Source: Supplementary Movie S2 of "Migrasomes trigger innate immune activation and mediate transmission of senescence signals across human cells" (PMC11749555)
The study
The authors compare young and senescent cultured human cells, mainly human mesenchymal stem cells (hMSCs), and ask whether migrasomes are involved in cellular ageing. Migrasomes are vesicles, about 0.5 to 3 µm across, described in earlier work as arising on the retraction fibres of migrating cells.

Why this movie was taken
It is the late-passage (passage 14, replicatively senescent) half of a pair of live recordings; Movie S1 shows early-passage (passage 4) cells. The cells are wild-type hMSCs on a confocal dish, transduced with a lentivirus carrying TSPAN4-GFP (green), a transmembrane protein used as a classical migrasome marker. Single panel, one colour, spinning-disk type or similar confocal system (Andor Dragonfly). The methods give one image every 5 min for about 6.5 h; the printed clock runs from 0:00:00 to 6:45:07 (h:min:s). Scale bar 20 µm.

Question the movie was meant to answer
What do TSPAN4-GFP-labelled structures in and around a late-passage hMSC look like, and how, if at all, do they change over several hours?

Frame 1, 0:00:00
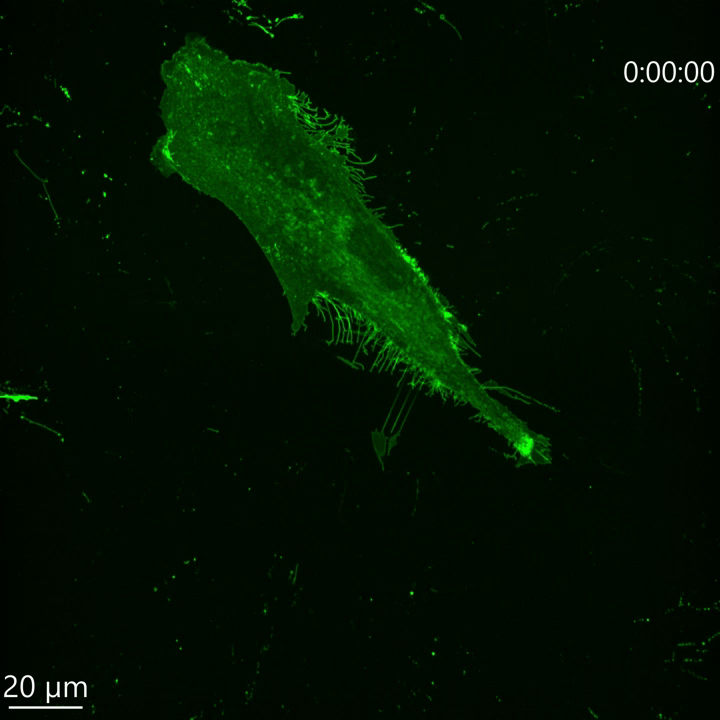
This hMSC carries TSPAN4-GFP, a tetraspanin that sits in the plasma membrane and in endosomal and lysosomal membranes, so the reporter outlines the cell and its internal vesicles together. In migrating cells, adhesion sites hold on while the cell edge withdraws, drawing membrane into retraction fibres. Earlier work shows tetraspanin- and cholesterol-rich domains swelling on these fibres into migrasomes, which are later left behind. The recording asks whether a senescent cell, typically large and slow, still makes fibres and migrasomes, and what becomes of them.

The cell is spread and polarised, about 150 µm long, with a broad, smooth-edged end that is probably the front and a narrow tail with a TSPAN4-rich tip. Vesicles, probably endolysosomes, crowd beside the dim oval nucleus. Thin, often bent fibres fringe both flanks, and a few long ones tether small membrane patches still stuck to the dish, which suggests that the sides have recently pulled inward. Filopodia could look similar in a single frame. Few fibres carry distinct round swellings, so migrasomes are not yet obvious; the bright beads along the nuclear flank are candidates. Puncta and beaded lines scattered over the dish are probably membrane shed earlier by this cell or others.

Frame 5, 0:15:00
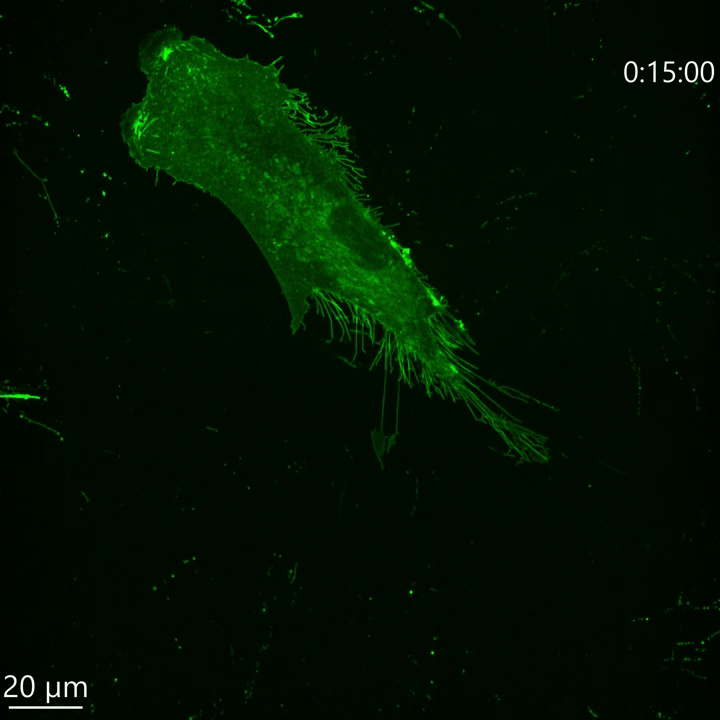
The cell is migrating toward its broad end, which confirms that this is the front, and its rear has just let go. The tail draws in about 7 µm by 0:10 and roughly another 20 µm by 0:15; the 0:05 image only repeats 0:00, so when the first retraction began is unknown. The speeding up still suggests contractile tension, probably from actomyosin, pulling as rear adhesions yield. Two lobes advance at the front and the nucleus shifts forward by about 6 µm; release of the rear may have helped both.

The withdrawing tail leaves a bundle of TSPAN4-positive fibres whose far ends stay near the old tail tip. Because these form by retraction with fixed ends, they are retraction fibres rather than filopodia. Of three tethers to the side patch, one is lost by 0:10, and the other two tilt as their cell ends move forward. The bright tail-tip membrane follows the cell inward and dims, so it was not shed whole. The new fibres are still mostly smooth, without obvious migrasomes.

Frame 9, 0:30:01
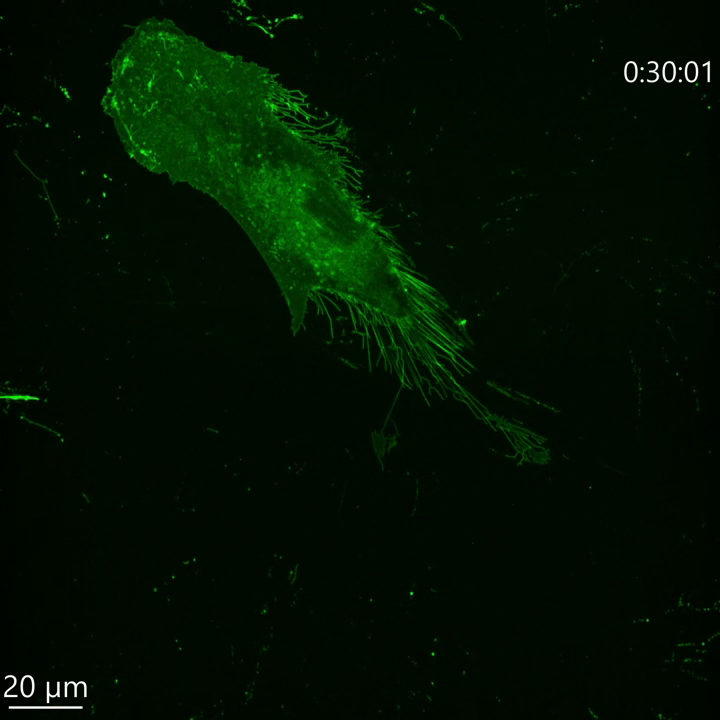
The cell keeps moving forward without a detectable pause. Its nucleus advances 3 to 4 µm between 0:15 and 0:20 and about 6 µm more by 0:30, a similar speed; the 0:25 image only repeats 0:20. By 0:20 the two front lobes have merged into one edge and the rear has drawn in again. By 0:30 the front is further forward and the nuclear-side rear flank has pulled inward. Probably rear adhesions yield one after another under sustained tension.

That flank leaves a fan of parallel retraction fibres, so fibre formation spreads beyond the tail. The bright beads beside the nucleus largely vanish as the edge withdraws, which weakens their case as migrasomes; they were probably folded or crowded membrane, perhaps drawn into the fibres. One bright patch stays behind at the old edge.

Older fibres are also failing. One of the two remaining side tethers lets go of the cell by 0:20, leaving a loose strand on its patch, and the other swings over to meet a neighbouring fibre by 0:30. A long tail fibre now lies separated from the cell as a beaded line, showing how similar traces on the dish could arise. Most attached fibres still lack clear round swellings.

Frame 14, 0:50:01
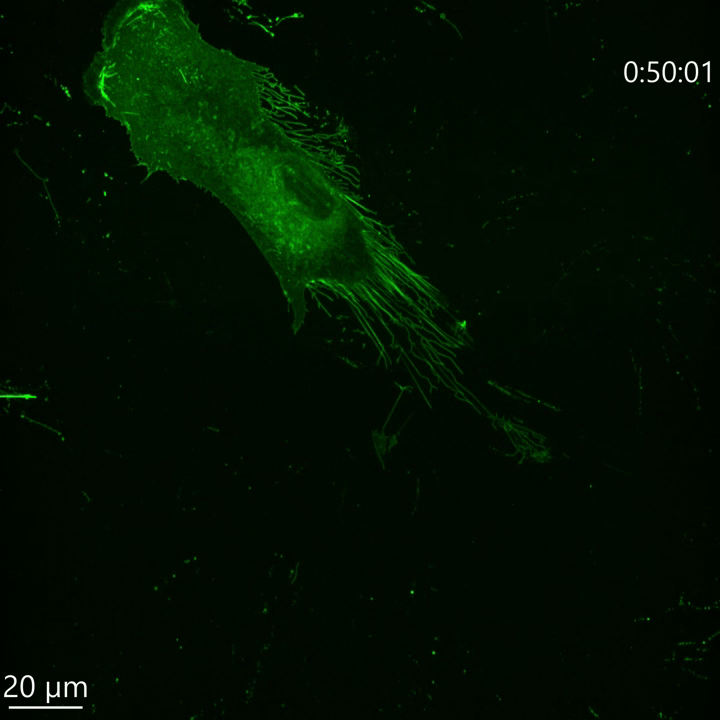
The cell keeps crawling at a fairly even pace, with its nucleus advancing about 3.5 µm in each 10 min; the 0:45 image only repeats 0:40 and shows no real pause. Between 0:30 and 0:40 the rear edge draws in while the front gains little ground, and by 0:50 the front has spread out of the field. A dim, thin margin now extends beyond bright TSPAN4-rich arcs, probably fresh lamellipodium spreading ahead of ruffled or folded membrane. The nucleus and its vesicle cluster have moved forward about 7 µm since 0:30, and the body edge between the tail fibres roughly twice that, so the rear is being reeled in toward the nucleus.

The far ends of the tail fibres stay put as they lengthen, again marking them as retraction fibres. A pointed side extension near the rear also holds its tip, probably a stubborn adhesion. The last side tether has parted from the cell, stranding its patch, and short fibres below the tail have broken into fragments. Fibre breakage, rather than visible migrasome swelling, still dominates what is left behind.

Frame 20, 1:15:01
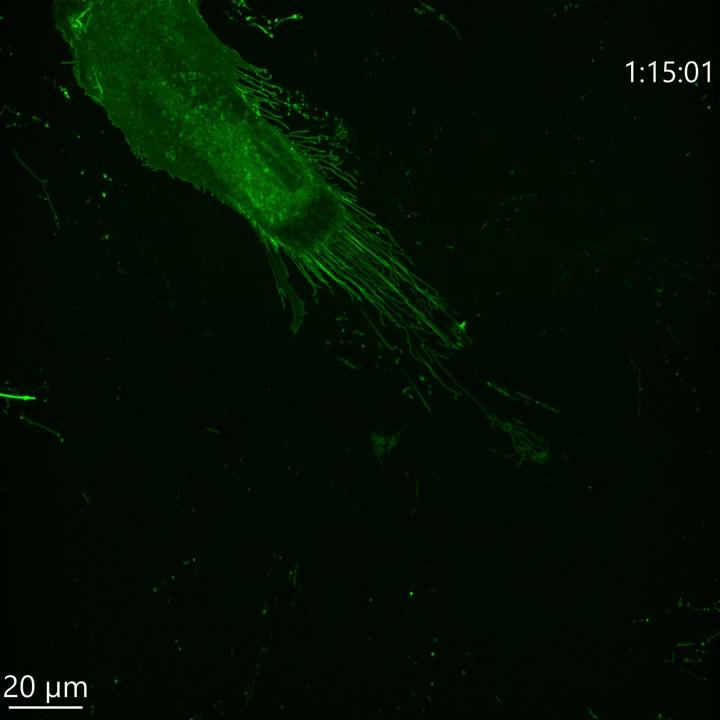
The cell slows and then moves off quickly as its pointed rear-side extension gives way. Between 0:50 and 1:05 body and rear barely move, the nucleus gaining only about 2 µm; by 1:15 it has advanced another 8 µm and the angular rear has become rounded. Because nuclear speed rises several-fold, this looks like a real hold and release, probably contractile tension outlasting the weaker adhesions. The extension first narrows at its base by 1:10, then is drawn into a few thin strands while its tip membrane stays stuck to the dish, showing how a broad adherent process becomes retraction fibres. Bright arcs at the front fade and re-form, which fits transient ruffles.

The tail fibres lengthen as the rear recedes, and the bright patch at their far ends stays put. By 1:05 to 1:10 several lower fibres lose their outer parts, and the strand left on the side patch vanishes, so loss continues alongside new fibre formation. The fibres are still mostly smooth; a small rounded spot on the old tail remnant is at most a migrasome candidate.

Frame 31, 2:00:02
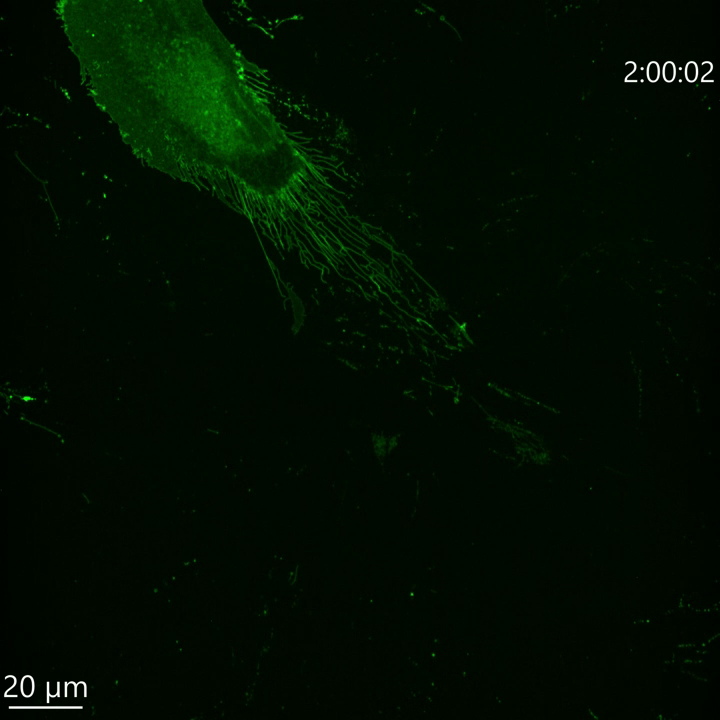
The cell keeps advancing, but its retraction fibres are losing tension and breaking up. The rear draws in about 6 µm by 1:20, roughly 5 µm more by 1:40 and 8 to 9 µm more by 2:00, close to 20 µm in all; it never clearly stops, since the still moments at 1:25, 1:45 and 1:55 are repeated images. The nucleus and vesicle cluster follow, and the flank facing the side patch leaves a new fan of fibres.

The last long link to the old tail remnant fails between 1:30 and 1:35. Membrane gathers in bright clumps along its former path, as expected if a stretched tube recoils and beads once an anchor or the tube itself gives way. A few lower fibres buckle in the same interval, and by 2:00 the main bundle's straight fibres have become wavy, probably because distal adhesions released or fibres gained membrane, while its bright end patch stays anchored. More of the outer bundle is now in fragments. A separate bright process at the field's edge also collapses into a spot by 1:35, perhaps from another cell.

These beads lie on breaking fibres, so they look more like breakage products than swelling migrasomes.

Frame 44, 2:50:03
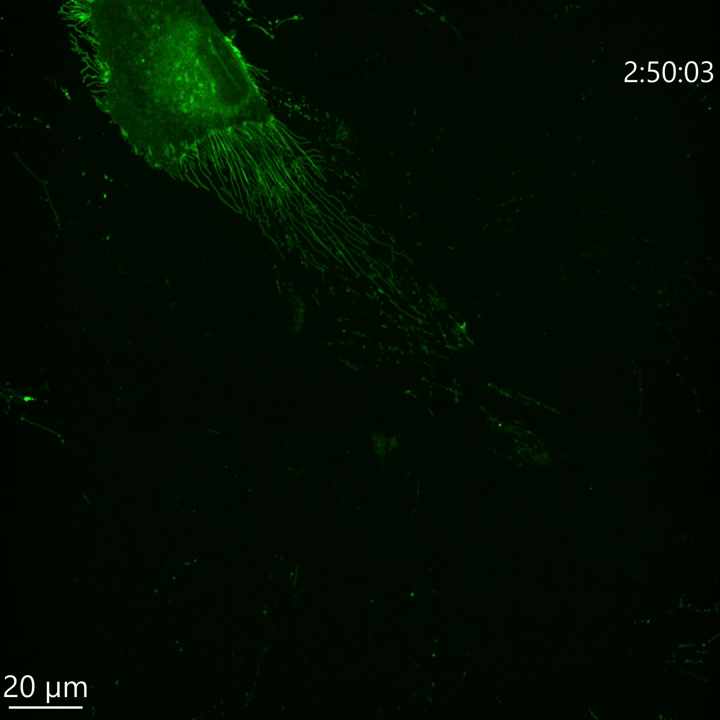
The hMSC is now pulling in its whole rear rather than just a narrow tail, so the retraction fibre array broadens. One rear flank notches inward first, by 2:05 to 2:15. The tail then shortens and flattens into a wide, slightly concave edge about 20 µm further forward by 2:50. The corner on the notched side lags, probably held by stronger adhesions. From about 2:15 the flank nearer the front also withdraws, leaving another fringe of fibres, so narrowing contributes along with forward movement.

The fibres next to the body look straighter at 2:50, but many there are freshly drawn; older fibres farther out straighten only partly. Renewed pull from the receding edge is likely, though it does not rule out distal release as a cause of the earlier slack. The membrane left by the old pointed extension changes from a smooth sheet to granules by 2:05 to 2:15, as if it were breaking up, while its tether survives until 2:20 and is gone by 2:30. Outer fibres continue to break into puncta near the persistent end patch. A small rounded tangle appears among the fibres by 2:35. Small beads dot the bundle, but none clearly swells into a migrasome.

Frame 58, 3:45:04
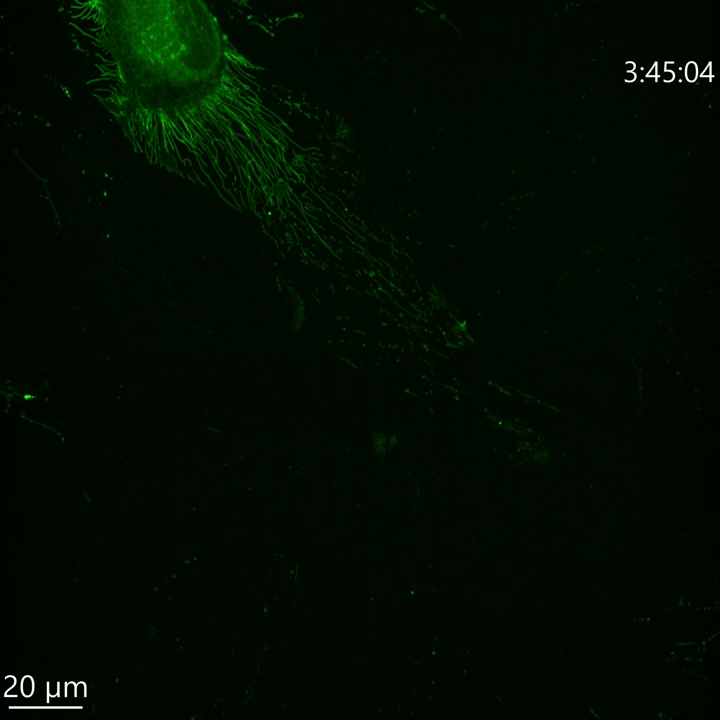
The hMSC now frees its lagging rear corner, and the first compact spot appears at the tip of its retraction fibres. The nuclear side of the rear pulls in first, up to about 3:05; the corner then thins to a dim sheet and is drawn into dense fibres whose ends stay near its old margin. Its delayed release supports stronger adhesion there. The nucleus moves forward roughly 12 µm, while the visible body narrows and its rear rounds, as expected when traction on both flanks is lost.

The TSPAN4-rich spot is absent at 3:00, at full brightness at 3:05, and neither grows nor moves to 3:45. Earlier work describes migrasomes developing over hours at fibre ends or junctions (PMC11473597), with TSPAN4 recruited gradually onto the swelling (PMC9950420). Arrival within 5 min suits a landed vesicle or debris, or sudden recoil of membrane, better than swelling. A small ring farther along the bundle is migrasome-sized, but could be a bead left by breakage. By 3:15 two rounded, mesh-like bodies stand out among the fibres. The larger, about 5 µm across, exceeds the usual migrasome range and may be coiled fibres or clustered vesicles. Farther out, long fibres keep fragmenting into rows of puncta.

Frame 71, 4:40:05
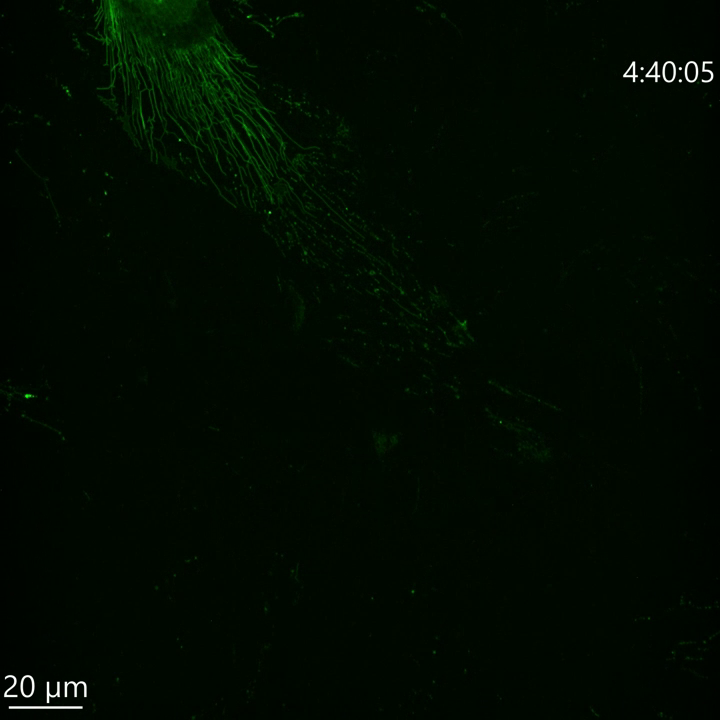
The hMSC keeps drawing its rear forward at a fairly steady pace, paying out membrane into retraction fibres as it goes. The body edge recedes roughly 17 µm and most of the nucleus leaves the field, while the far fibre ends stay anchored. The crowded fibres at the freed corner spread into a long, mostly smooth array, and a dim membrane fringe remains at that corner's old margin. Several fibres there now bend and join in Y-shaped junctions, probably because neighbouring membrane tubes fuse at their bases or one fibre draws out from several adhesions.

The compact TSPAN4-rich spot has now lasted about 95 minutes without moving or growing, and dims slightly; it is durable, but that alone does not make it a migrasome. A second spot appears on a curved corner fibre by 4:35, where the fibre was smooth at 4:25, and it too arrives at full brightness. Capture of a drifting vesicle by the fibre is at least as likely as local swelling. The larger mesh-like body persists but is less distinct. The outer array and its end patch change little, so fragmentation has slowed, and new fibres still outnumber convincing migrasomes.

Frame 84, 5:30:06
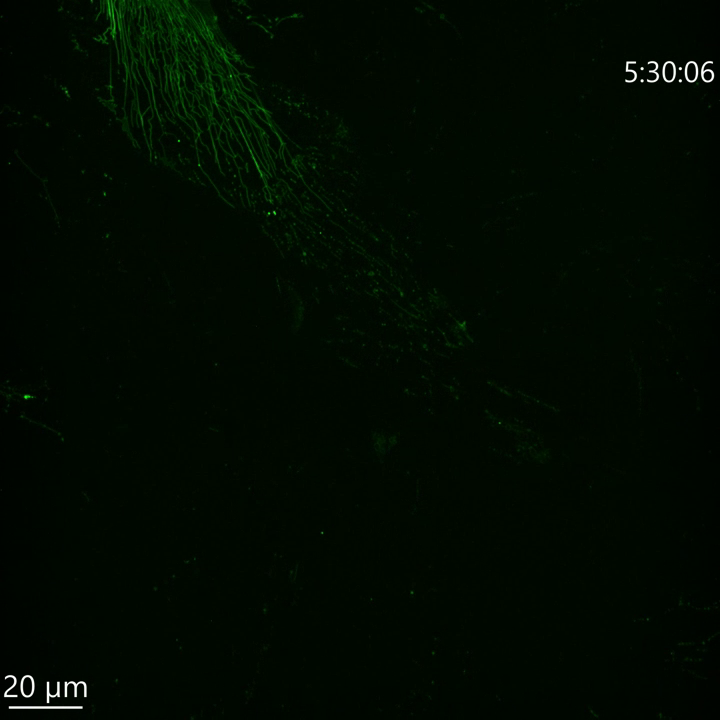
The hMSC has now almost crawled out of view, leaving a broad retraction fibre array still leading toward it. By 5:15 most of its rear edge has passed the field's edge, a retreat of at least 10 µm; only a dim flank remains at 5:30. Fibres keep lengthening at their cell ends while many outer ends stay put, so anchorage persists far behind the body. Branches remain among the corner fibres, making them lasting features of the network.

Bright spots accumulate on the trail, but they arrive suddenly rather than swell. The older TSPAN4-rich spot has lasted about 145 minutes. A neighbour is there at full brightness by 5:25, another sits partway along a fibre from 5:10, and the corner spot has lasted 55 minutes, while the fibre beyond it has gone. A similar spot also lands by 5:15 on bare dish that this cell never crossed in the movie, and stays. Landed vesicles or debris are therefore a good explanation for the others, although migrasomes that matured elsewhere could be among them. The larger mesh-like body fades into the fibres, favouring a temporary tangle over a giant migrasome. Most fibres remain smooth, and the outermost array changes little.

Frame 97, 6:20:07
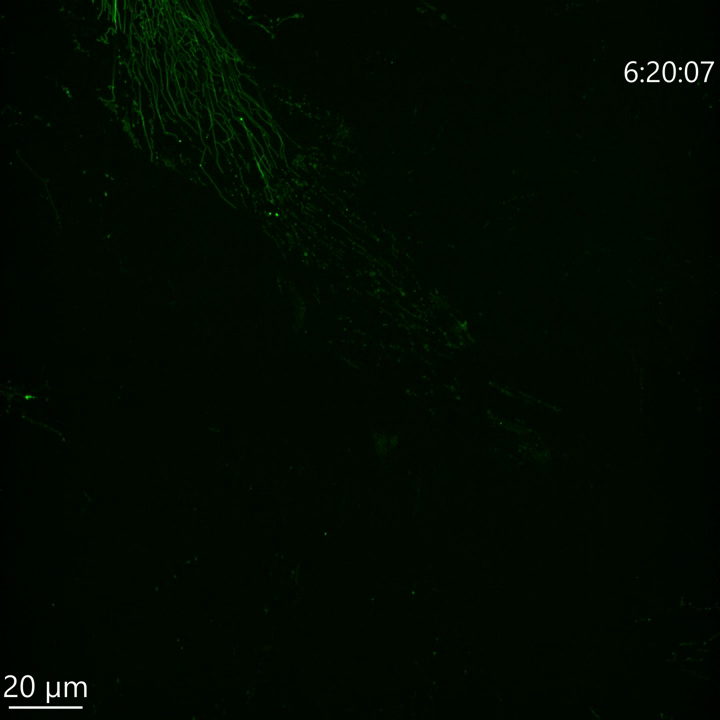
The retraction fibres are slackening and losing outer segments as the hMSC leaves its trail behind; its last dim flank is gone by 6:20. The array stays fairly straight until about 6:10, then many fibres near the cell become wavy and mesh-like by 6:15 to 6:20. The outer stretch of a long fibre on the flank facing the old fan disappears between 6:10 and 6:15, with the slackening. Probably some far adhesions or fibres failed and the remainder recoiled. Reduced pull from the unseen body could also cause slack, and the movie does not yet separate the two.

A bright spot is present partway along a fibre at 6:05, with nothing comparable at 6:00, and persists to 6:20, shifting by only about 2 µm, so it is probably attached to moving fibres. It arrives at full brightness while the array is still straight, so membrane gathered by this recoil is an unlikely source; a captured vesicle fits better than a growing migrasome. The older end spot has now lasted about 195 minutes and its neighbour 55, both without growth. The two corner spots also remain. These are durable vesicle-like structures, but few and unproven as migrasomes.

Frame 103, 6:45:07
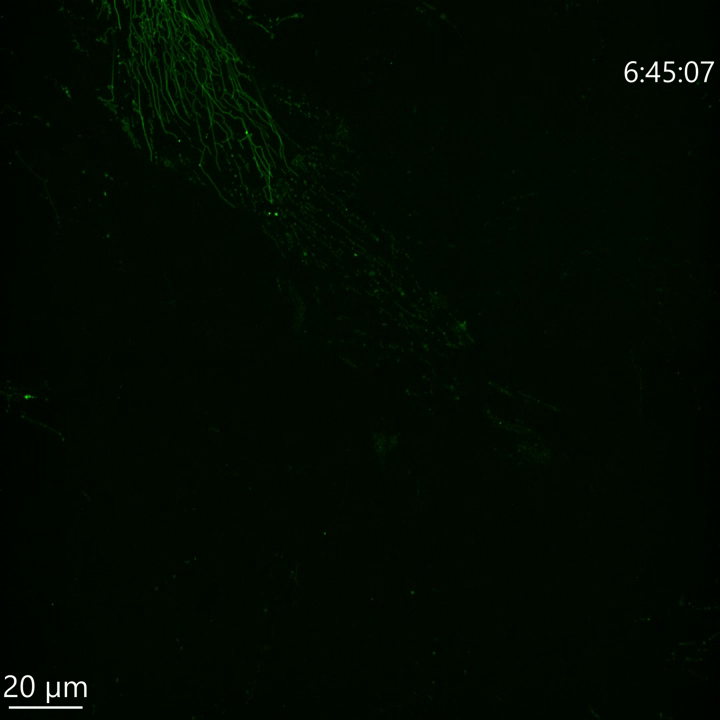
The retraction fibres stay slack and tangled, and they now shift both toward and away from the departed hMSC. The bright spot partway along a fibre swings about 2 µm toward the cell by 6:25, then almost 5 µm outward by 6:30, ending about 4 µm farther out than at 6:20. The first movement fits recoil after a failure on the dish side; the second fits reduced pull, or fibre release, from the unseen body. Both ends of the network are probably giving way, while many outer ends hold their positions. Junctions beside the spot suggest that it rides on a connected membrane network.

A new TSPAN4-rich spot appears by 6:25 among the old, fragmented fibres and persists to the end. So far from the cell, it is more likely a landed vesicle or debris than fresh migrasome growth. The paired end spots have lasted about 220 and 80 minutes without growth, and like every other durable bright spot followed here they reached full brightness within one interval. Overall, this late-passage cell still migrates and leaves abundant fibres, but no spot is seen to swell into a migrasome; comparison with young cells needs Movie S1.

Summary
This late-passage hMSC crawls by extending its front and withdrawing its rear and flanks, probably under actomyosin tension. Its speed varies, with one clear slow spell from 0:50 to 1:05 before the rear-side extension gave way; most other apparent pauses are images repeated under an advancing clock. Where the rear or flanks withdraw while adhesions hold, plasma membrane is drawn into TSPAN4-positive retraction fibres. The tail released by 0:15 and left the first bundle. The flanks added fans at 0:30 and 2:00, and by 2:50 the whole rear was receding as a broad edge. The lagging corner came free by 3:45, producing a dense array that stayed after the body left view between about 5:15 and 6:20.

Older fibres broke meanwhile: side tethers were lost one by one between 0:00 and 0:50, the old tail link parted at about 1:35, and outer fibres became rows of puncta. Slack near 2:00 eased only partly by 2:50, and fibres were slack again at the end, probably from failure on the dish side and reduced pull on the cell side. A few compact spots appeared from 3:05, each at full brightness within about one interval, and lasted without swelling. Overall dimming of stationary membrane probably includes bleaching.

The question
The movie answers this partly. The TSPAN4-GFP structures around this cell are mainly long, thin, sometimes branched retraction fibres, with fragments, puncta and adherent patches (0:50, 2:50, 4:40). They change markedly: fibres form and lengthen as the cell retreats, then slacken or fragment while many outer ends stay fixed. Migrasome formation is not seen. A fibre-end spot present from 3:05 gained a neighbour by 5:25, and both remain at 6:45, but they arrived suddenly, and a similar spot settled on bare dish at 5:15. Earlier work gives migrasomes hours to develop (PMC11473597), so landed vesicles or debris are at least as likely. Without a second marker or a resolved lumen, this stays open. The cell's exit hides later formation near the body. The paired early-passage movie also shows a migrating cell leaving a branched, lasting fibre trail and spots that appear abruptly, so one cell of each cannot show an effect of ageing.

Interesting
First, the cell is fairly motile: its nucleus travels roughly 60 to 70 µm by 2:50, over 20 µm per hour. The rate is reasonably sure, its meaning is not. Late-passage cultures may contain cells that are not yet senescent. Tracking many cells, then staining the same ones for SA-β-gal, p16 and EdU, would test this.

Second, fibres become rows of puncta without a visible migrasome stage, clearest in the outer array by 2:50. This resembles retractosomes, vesicles of 50 to 250 nm that form along broken retraction fibres within minutes (PMC11473597). I am fairly confident of fragmentation, less so of sealed vesicles, which would be too small to resolve here, and bleaching could hide thin links. Faster imaging with a second membrane dye, then electron microscopy of the same trail, would help.

Third, fibres branch at 4:40 and slacken together after 6:10, so they may form a connected network sharing tension from the cell. This is moderately likely for tension, uncertain for membrane continuity. Laser cutting could test tension, and FRAP across junctions could test continuity.

